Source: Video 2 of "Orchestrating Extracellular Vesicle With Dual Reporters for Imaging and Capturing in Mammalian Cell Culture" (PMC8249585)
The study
The authors fuse a membrane protein (viral VSVG or a truncated human CD63) to GFP and a 6xHis tag, express it in human 293T cells, and test whether extracellular vesicles (EVs) can be labelled, captured on nickel beads and followed into recipient cells.

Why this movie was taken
It is one of three recordings that go with the nanoparticle tracking analysis of EV preparations. EVs were isolated from serum-free 293T medium by centrifugation, 0.22 µm filtration and ExoQuick precipitation, then diluted and lit by a 405 nm laser in a NanoSight LM10. The grey image is scattered laser light, not GFP fluorescence; no cells are filmed. Single panel, 640 by 480 pixels, 200 frames. The sample is 6xHis-VSVG-GFP EVs, 6xHis-tCD63-GFP-Puro EVs or EVs from non-transfected cells; the file does not say which. Methods give 60 s per recording, but the time span of this file is not stated. No clock or scale bar.

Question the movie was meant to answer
How do the particles in this EV preparation look and move in liquid?

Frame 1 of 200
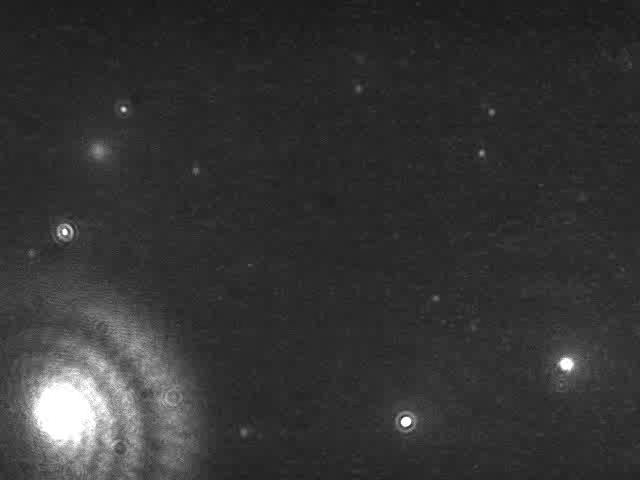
Extracellular vesicles are membrane sacs that 293T cells release either by budding from the plasma membrane, a route VSVG is known to promote, or by fusing CD63-rich multivesicular bodies with it. Here they have been separated from their cells and suspended in liquid, where nothing powers them: water molecules strike each vesicle unevenly and it diffuses, smaller ones faster. The recording will probe that Brownian motion, from which tracking estimates hydrodynamic diameter. Scattered light reveals any particle, so it cannot tell a tagged vesicle from an untagged one, or from a protein or polymer particle carried through ExoQuick precipitation.

At the start the suspension is sparse and heterogeneous. About a dozen or more particles are discernible, mostly faint points that could be single small vesicles, plus a few far stronger scatterers. Because scattering from small particles rises roughly with the sixth power of diameter, modest size differences could produce much of this range; the rings and halos are diffraction and defocus, not vesicle membranes. One enormous, saturated source greatly outshines the rest. Since the medium passed a 0.22 µm filter before precipitation, it is probably an aggregate formed afterwards, or a contaminant or surface-bound scatterer. One frame cannot yet show which particles diffuse freely.

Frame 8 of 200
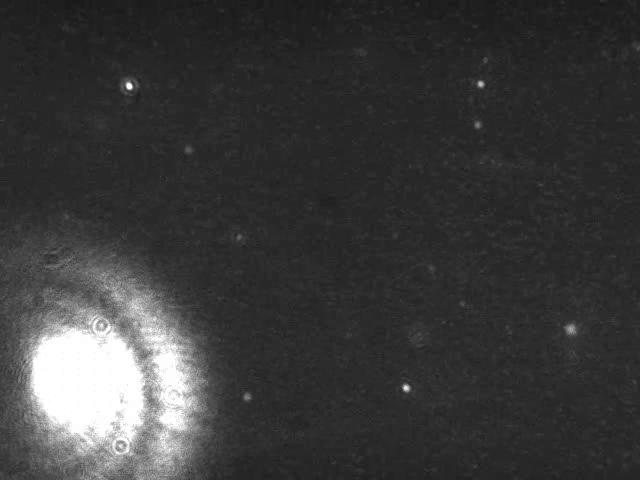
The liquid is carrying nearly all the particles along together, and each vesicle's own diffusion rides on that flow. Faint and strong scatterers shift in one shared direction, though not equally far, while their sideways wander differs in size and sign, as expected from independent Brownian steps. The frames do not show what drives the drift. Residual flow after loading or laser heating could do it; published guidance treats steady drift as a fault, such as an air bubble or a leaking seal [PMC3760643]. Whatever its source, it says nothing about vesicle size and must be subtracted before diameters are estimated.

The enormous scatterer drifts at about its neighbours' pace, so my earlier surface-bound option now looks unlikely. Its brightness swings sharply between frames while others do not flicker in step, arguing against laser fluctuation and suggesting an irregular aggregate tumbling in the beam. Several particles fade, including one strong scatterer near it that has almost disappeared, probably by leaving the focal or illuminated layer rather than by rupturing. The small rings that stay fixed over its halo do not move with the liquid, so they are probably optical blemishes rather than vesicles.

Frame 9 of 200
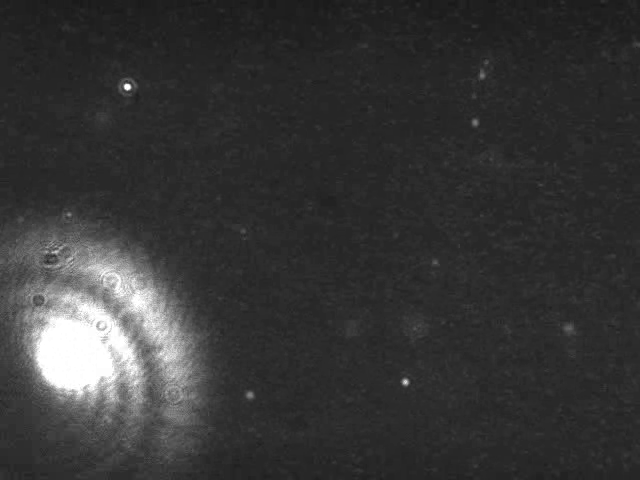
In this single step each particle's own Brownian kicks are comparable to the drift they share. Most still move the same way as before, but by very different amounts, and their sideways steps go in both directions. The strong compact scatterer with a diffraction ring hardly moves and does not follow the drift. A Brownian kick against the flow is enough to explain that, or locally slower flow. Being large would not, because a current carries a slowly diffusing body as fast as any other. One step cannot decide. One particle dims sharply while a close neighbour stays visible, and faint points vanish or appear elsewhere, as expected if vesicles diffuse through a thin observable layer.

The giant scatterer's saturated core shrinks and its fringes rearrange, which supports an irregular aggregate turning in the beam. Its glare shifts several times farther than its neighbours, so my earlier estimate of its pace was unreliable: reshaped scattering can mimic movement. Some rings hold position as the halo changes and others emerge where it now falls, strengthening the case for stationary optical blemishes.

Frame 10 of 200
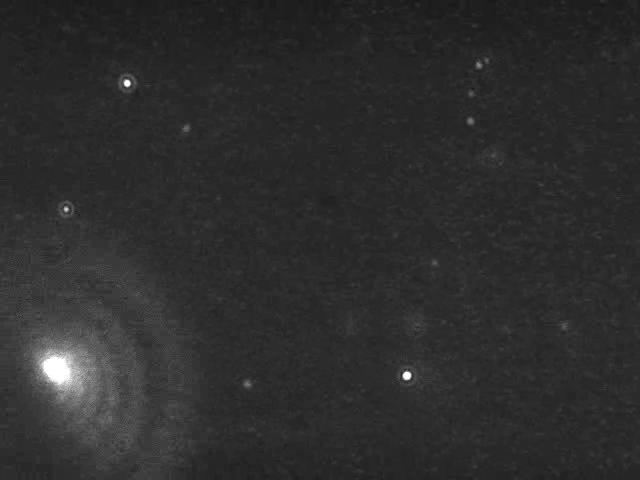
The vesicles keep drifting together while diffusing, and depth now explains more of their brightness. Most localizable particles move in roughly the same direction but by unequal amounts, and one faint particle barely moves. The compact ringed scatterer now takes a modest step with the flow, so it is not stuck. Two other particles, one beside the giant's halo and one well away from it, brighten and show diffraction rings, while faint points appear and disappear elsewhere. Probably they are moving through focus or into stronger light. My first note leaned too heavily on size to explain the brightness range.

The giant scatterer's core shrinks sharply and its halo nearly collapses while others brighten, again arguing against a laser dip. Its bright centre shifts against the drift, so it is a poor measure of the body's motion. Tumbling fits, but leaving the beam or changing depth could also dim it. The fixed rings all but vanish with the halo, as expected if that light revealed optical blemishes.

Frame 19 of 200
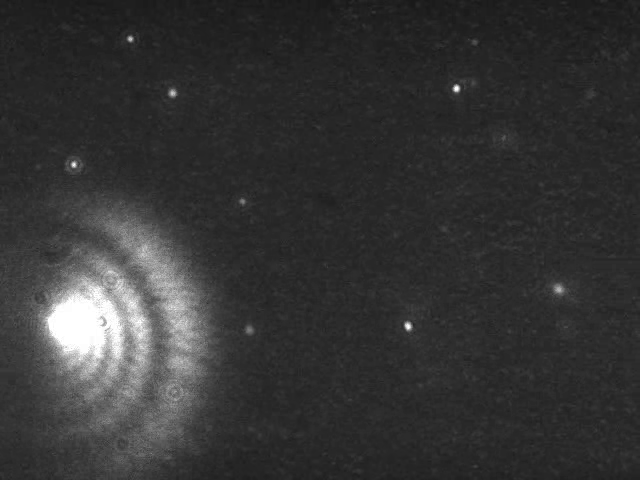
Over this longer interval drift outweighs diffusion, because flow carries a vesicle in proportion to time while random displacement grows only with its square root. All the traceable particles have moved clearly along the shared direction, by unequal amounts, with smaller sideways excursions of either sign. Local flow, depth and Brownian motion probably all contribute to that spread.

The giant scatterer dwindles to a compact source, then recovers and flares brighter than at the start of the interval, so it has neither left nor broken up. While compact it travels at nearly the same pace as its neighbours, confirming that it is suspended. Tumbling of an irregular aggregate remains the likeliest cause, though passage through uneven light is possible.

The ringed scatterer nearest it also brightens, almost vanishes and returns, while others peak at different times. Since such swings reverse within a few frames, I leaned too readily on focus: rotating clusters or non-spherical vesicles could contribute too. Brightness is therefore a poor proxy for vesicle size here.

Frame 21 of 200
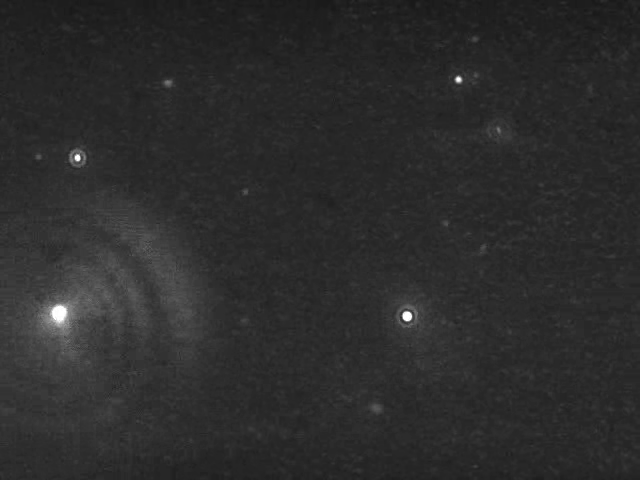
Each vesicle is still taking its own random path within a common current. Most traceable particles advance by similar amounts along the flow, while their sideways steps go either way and in some cases approach the size of the drift. Those departures from shared motion carry the size information; these few steps are too few for a reliable diameter.

The giant scatterer collapses again, first to an elongated core and then to a compact source. Repeated loss and recovery fits a tumbling aggregate better than steady escape from the beam, although uneven illumination remains possible. Its shape still makes its sideways displacement unreliable.

Other particles change independently: the ringed one near it brightens first, then a distant strong one flares and gains a ring. Another strong scatterer almost vanishes in one step, a faint one disappears, and a diffuse one emerges elsewhere. Exchange through the observable layer probably contributes, but rotation could explain the abrupt fading; nothing shows vesicles rupturing or forming.

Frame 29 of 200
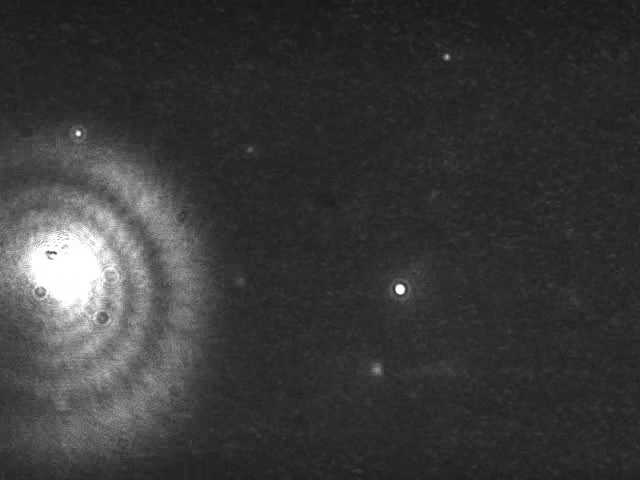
The current is still carrying the particles along, but distances covered over these eight frames differ about threefold. The three strong compact scatterers travel similar distances; one faint particle goes much farther than they do, while a faint ringed one covers only about half their distance. Neither brightness nor size explains that order, because the giant scatterer, followed while compact, keeps pace with or outruns the strong ones. Flow that varies with depth probably contributes, alongside diffusion. Three particles on the side away from the giant also shift sideways in the same sense, so I should not credit all sideways motion to Brownian kicks.

The giant itself fades to a dim spot, then flares back to saturation along a continuous path, so one body persists through the change. Tumbling remains likeliest. The strong far-side scatterer that almost vanished in the last interval lights up again on its expected path, is brightest as the giant is faintest, and fades within a few frames. Its return means it neither ruptured nor was carried away; it probably rotates or wavers at the edge of the observable layer. A tracker would cut one such particle into several short tracks and count it more than once.

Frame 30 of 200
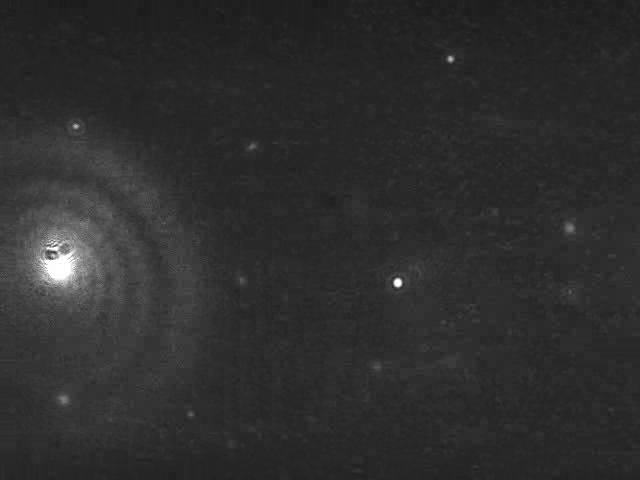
Random kicks clearly reshuffle the vesicles' pace in this single step. Most traceable particles still advance along the shared drift, but one strong compact scatterer far from the giant steps slightly backward. Two others, including the one with the most saturated core, now outpace several fainter ones. Pace in any one step is therefore not a fixed property of a particle, and this weakens my case for depth-dependent flow, although one step cannot exclude it.

The giant's core and halo collapse again, probably because the aggregate turned. Two particles become distinct where its glare was strong or fading out, one of them on a faint patch already present. They were probably masked rather than newly arrived, so one large contaminant can make tracking undercount nearby vesicles. Beyond the glare, the strong far-side scatterer, barely visible a moment ago, brightens sharply once more while another particle dims. Repeated fading and recovery along one path fits rotation or wavering through the observable layer.

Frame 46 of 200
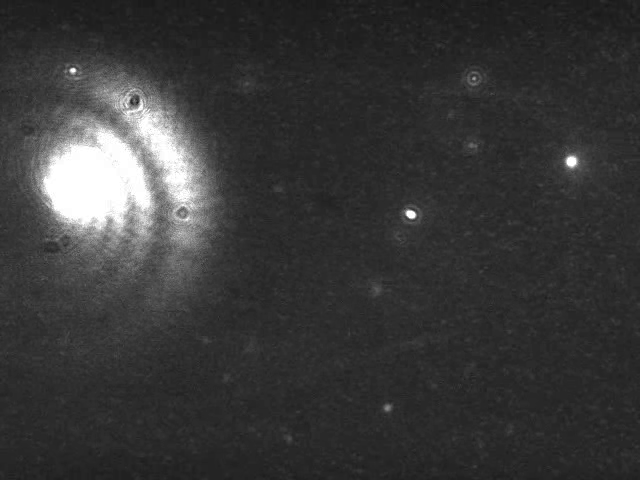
The current continues to carry the suspension, and over this longer run the particles' paces spread too widely for diffusion alone, which revives depth-dependent flow. The strong compact particle near the centre and the giant are among the fastest. Most fainter particles cover only about two-thirds to nine-tenths of the central particle's distance, although one keeps up with it and one outruns it. A defocused particle that emerges midway covers about two-thirds as much. Sideways paths remain individual: one faint particle wanders one way while the central one moves slightly the other.

The giant dims, flares, fades to a faint spot, then flares back to heavy saturation. Dark marks inside its core stay put while it drifts past them, so I was wrong to treat all core reshaping as evidence of an irregular body; the repeated brightness swings still favour tumbling. The ringed particle near it stays bright for several frames as the giant fades, then weakens. That slower change could reflect depth, but nothing indicates vesicle growth or rupture.

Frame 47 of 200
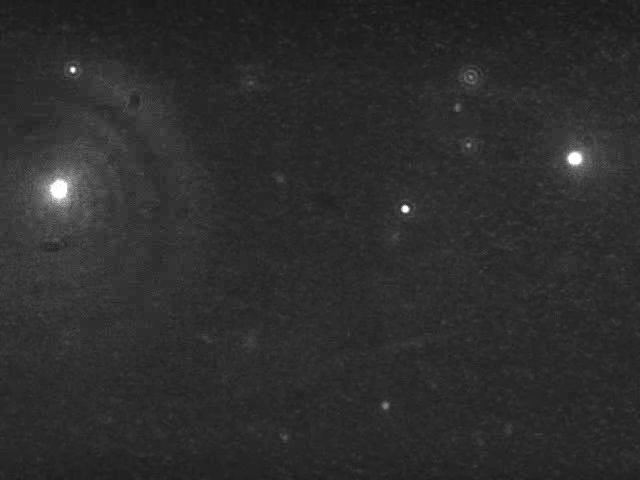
Brownian kicks dominate again in this single step: the vesicles still share a weak drift, but their sideways moves are often as large or larger. No clearly traceable particle goes against the flow, yet the ringed one near the giant barely advances. The strongest distant scatterer makes hardly any sideways step, while the compact particle near the centre steps clearly toward the giant. A diffuse neighbour of that compact particle makes a smaller step the same way but hardly follows the drift, so coincidence and local flow cannot be separated here.

The giant's glare collapses in one step while the distant strong scatterer slightly brightens, again favouring tumbling over a laser dip. Its bright centre jumps sideways several times farther than its neighbours move, which the lost glare explains better than transport does. Elsewhere one faint particle sharpens and gains a ring, another brightens, and a diffuse one disappears, probably through changing depth or orientation; nothing indicates that vesicles formed or ruptured.

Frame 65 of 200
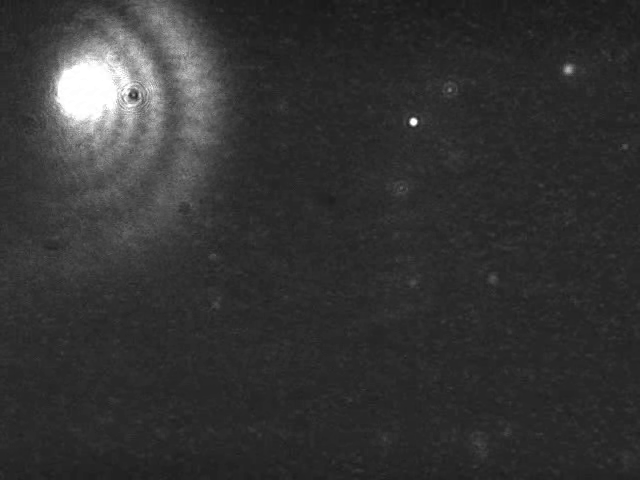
The current is flushing particles through the observed volume, so a tracker can follow each vesicle only for a limited time. The ringed scatterer near the giant travels to the edge of view and is lost there, almost certainly carried out. The giant, the central compact particle and the distant strong scatterer keep a similar overall pace. One faint particle, followed with a brief gap, goes about 1.4 times as far, consistent with a different flow layer plus diffusion. Sideways, the compact and distant particles end with small displacements in opposite directions, the part more useful for sizing.

The giant keeps swinging in brightness, while the compact particle stays bright apart from one brief dip, the ringed one fades as it nears the edge, and the distant one weakens late. Their courses do not follow the giant's, so shared illumination is not driving them; tumbling of the giant still fits. The distant scatterer ends soft and dim, probably shifting depth or leaving strong light. The ringed dark mark beside the flaring giant barely moves as the giant drifts level with it, so it is an optical shadow, not a vesicle.

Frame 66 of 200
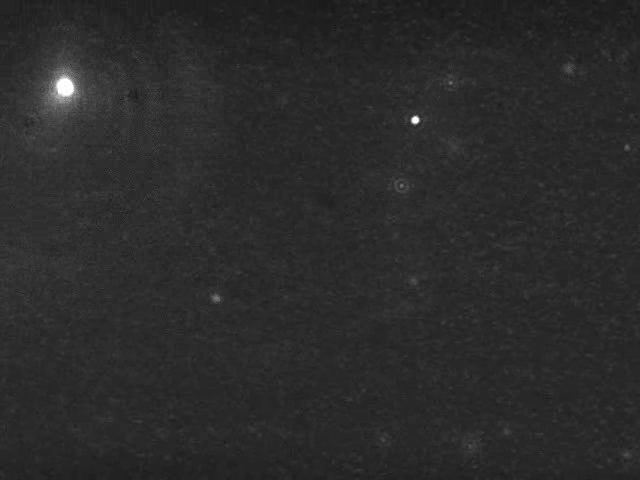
Brownian kicks are again breaking up the shared drift. Two faint particles, one downstream of the bright central scatterer and one well upstream of the giant, move about four times as far along the flow as that central particle. A small particle at the far edge steps slightly backward, and several others barely advance. With neighbours differing this much, one step gives neither a flow speed nor a diameter.

The giant scatterer loses most of its glare while the central particle stays bright, again as expected if an aggregate rotates rather than if the light changes for all. Its bright centre jumps sideways about ten times farther than the central particle, again probably from reshaped scattering. The distant strong scatterer fades further, one diffuse particle disappears, the particle upstream of the giant brightens, and two faint ones show clearer rings. These opposite changes suggest individual shifts in depth or orientation, not vesicles forming or rupturing.

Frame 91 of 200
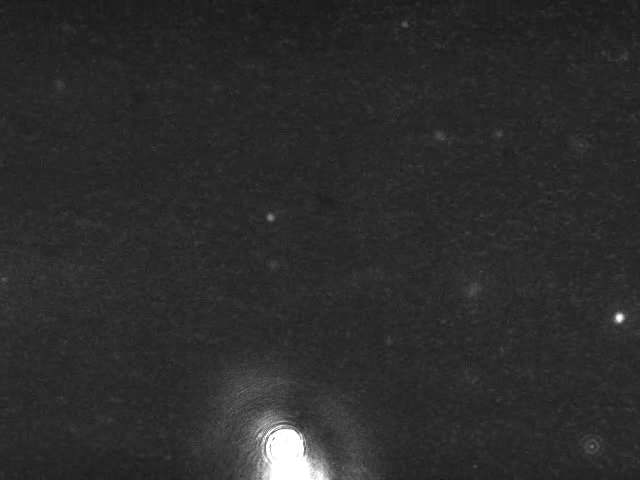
The current is renewing the sampled population: particles leave at the downstream edge while others enter opposite. The giant dims, nearly vanishes for a frame and recovers more than once as it drifts on; it is bright again at the downstream edge, where it is cut off by the edge and carried out whole, not broken up. A second giant enters from the upstream side before the first has gone, so both are in view for about five frames. It alternates between a compact core and heavy flaring, its halo changing sides, which again fits an irregular tumbling aggregate. I was wrong to treat the oversized contaminant as a single exception; the preparation holds at least two, perhaps from ExoQuick precipitation or later clumping.

Pace still varies. The strong scatterer at the far side covers about 1.4 times the central particle's distance, while a ringed, out-of-focus one nearby covers only about a third of the strong one's over the second half. That supports slower flow at another depth, though diffusion contributes. The central particle fades as it closes on the downstream edge, probably through changing depth or illumination; nothing shows vesicles rupturing.

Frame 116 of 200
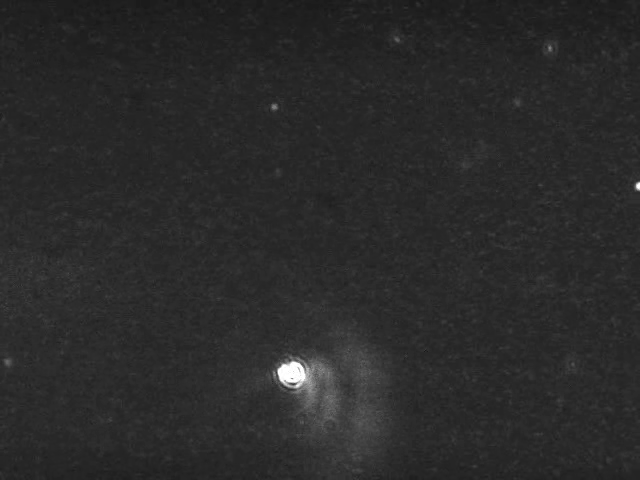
The current keeps moving the suspension, but the second giant now lags: it covers only slightly more than half the distance of the strong scatterer at the far side, with a faint particle near the midline in between. Slow diffusion would not make a large body drift more slowly, so slower flow at its depth is likely. Late in the interval a small bright particle closes on the giant from upstream, as that would predict. A diffuse, defocused particle keeps pace with the strong one, and of two ringed particles downstream one lags and the other travels much farther. Blur alone therefore does not mark slow flow, and I relied on it too much in my last note.

Sideways, the strong scatterer wanders to the edge of view while the faster ringed particle shifts the opposite way, consistent with individual diffusion, though local flow could add to it. The giant dwindles until it almost disappears for a frame, recovers, then flares to one side, as a slowly turning aggregate would. The bright central particle recovers briefly and reaches the downstream edge, where it is carried out. The midline particle becomes very faint and returns, so fading alone does not mean loss. Another strong scatterer comes into view at the opposite edge and later dims.

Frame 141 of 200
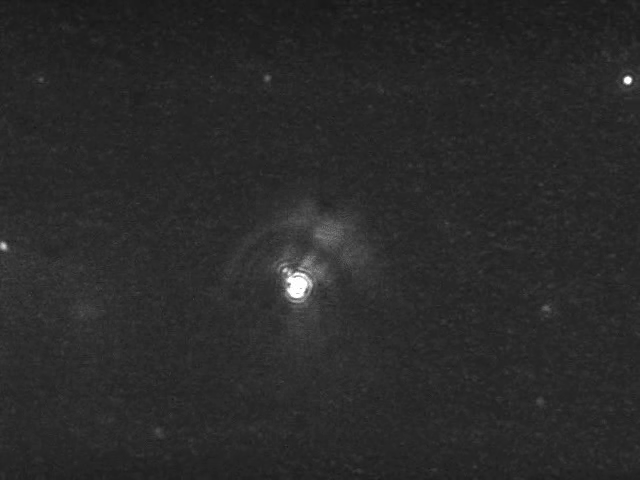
The current still carries the suspension, but the giant's lag has shrunk: it now covers about four-fifths of the strong far-side scatterer's distance. Smaller particles still pass it. The one approaching from upstream keeps gaining until it is lost in the giant's rings, while another emerges from the glare on the downstream side and draws steadily ahead. Both are distinct at the same time, so they are two particles, probably in faster flow at another depth. A ringed, initially faint particle on the far side covers only about half the strong scatterer's distance, while the scatterer at the opposite edge slightly outpaces it. The strong scatterer wanders back from the edge of view, showing a random sideways path.

The giant dims, flares and dims again before brightening. A small ringed spot sits on the same flank of it through much of the interval at a nearly constant distance and travels with it, probably another part of the aggregate or an attached particle, though an optical ghost is possible. A rigid tumbling body should swing such a part around, so I was too confident about full tumbling; rocking or changing illumination could contribute. The faint midline particle nears the downstream edge and is lost, probably carried out or faded, while faint particles appear upstream.

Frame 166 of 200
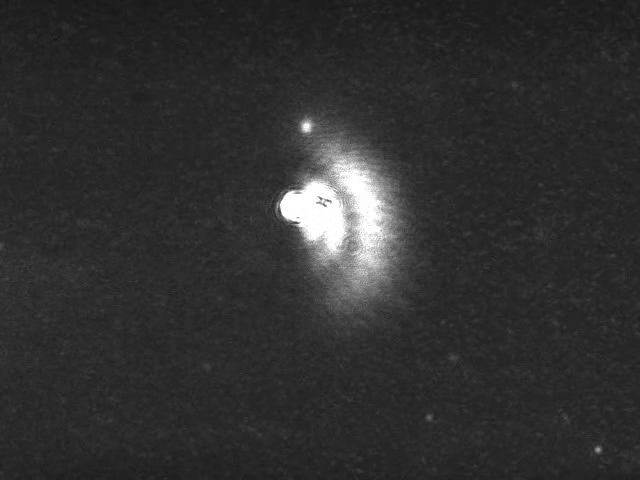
The current has carried one small scatterer well clear of the giant. Already separate when the interval began, it can be followed through the giant's glare and brightens downstream. It travels about a third farther than the giant and the gap between them grows by more than half, so it is an independent particle, probably in faster flow, helped or hindered by diffusion. Two faint particles that enter upstream also outpace the giant slightly.

The giant first flares heavily toward one side, twice within a few frames, then fades until little but concentric rings remains. It recovers unevenly, returning to a compact ringed core before it bursts into another heavy one-sided flare. Rocking of an irregular body fits this mixture of slow and abrupt changes, though depth or illumination could contribute. The small ringed spot is not distinct here, even when the giant is compact; at the giant's dimmest, its core looks double, perhaps because a second part had turned nearly in line with the first. The dark marks again stay put as the giant moves.

The strong far-side scatterer dims abruptly close to the downstream edge and is then lost, so fading as well as transport ended its visible track.

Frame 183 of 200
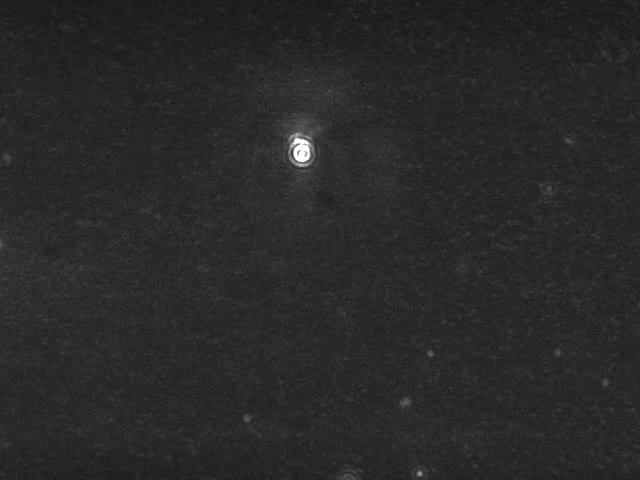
The current is pulling the small companion decisively clear of the giant. Over the first six frames it travels well over twice as far, then fades to near invisibility before reaching the downstream edge. This strengthens the case that it is an independent particle; a different flow layer plus diffusion probably explains its pace. Its fading suggests a change of depth or orientation rather than rupture. A bright particle upstream, followed throughout, covers only about a quarter more distance than the giant, while its sideways path reverses as a diffusing vesicle's would.

The giant keeps its one-sided flare at first, drops, flares once more, then collapses to a round, ringed core, so slow turning alone does not cover all its behaviour. A small ringed spot then reappears on the same flank of the core as before, and the core briefly stretches into a chain of spots before the lobe shifts toward the downstream side. A part that keeps returning to one flank, but shifts around it, fits a rocking aggregate of several pieces better than an optical ghost, though changing interference could mimic it. The dark mark stays fixed as the giant leaves it behind, confirming an optical shadow. Several faint particles brighten or enter upstream, renewing the sample.

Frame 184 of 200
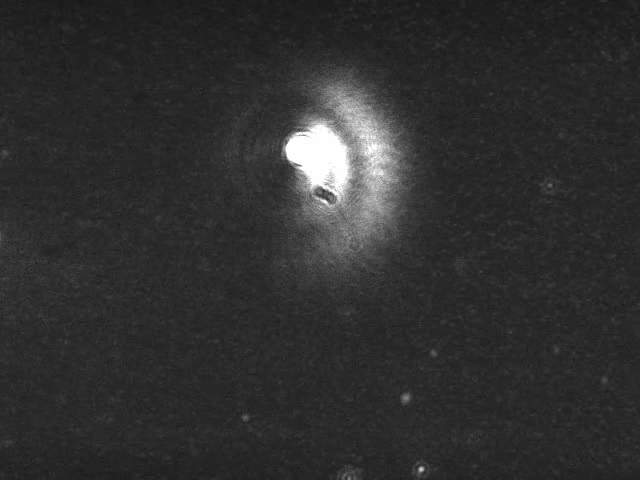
The particles still share a weak drift, but Brownian kicks set much of each one's path in this single step. The two brighter upstream particles advance clearly. Two fainter ones, one on their downstream side and one nearer the giant, move mostly sideways with almost no advance, and a third shifts sideways the opposite way. These individual departures, not the common advance, carry the size information.

The giant goes from a compact ringed core to a huge one-sided flare. Its rounded end stays near the old core, so the glare has spread while the body has barely moved. Away from the glare some particles brighten and others dim, which argues against a laser surge. Large irregular bodies scatter light in narrow lobes, so a small turn could probably swing one into the objective; I was too quick to set abrupt changes against slow turning. The small lobe beside the core is lost in the glare and cannot be followed. The dark mark reappears in its old place, again as a fixed optical shadow.

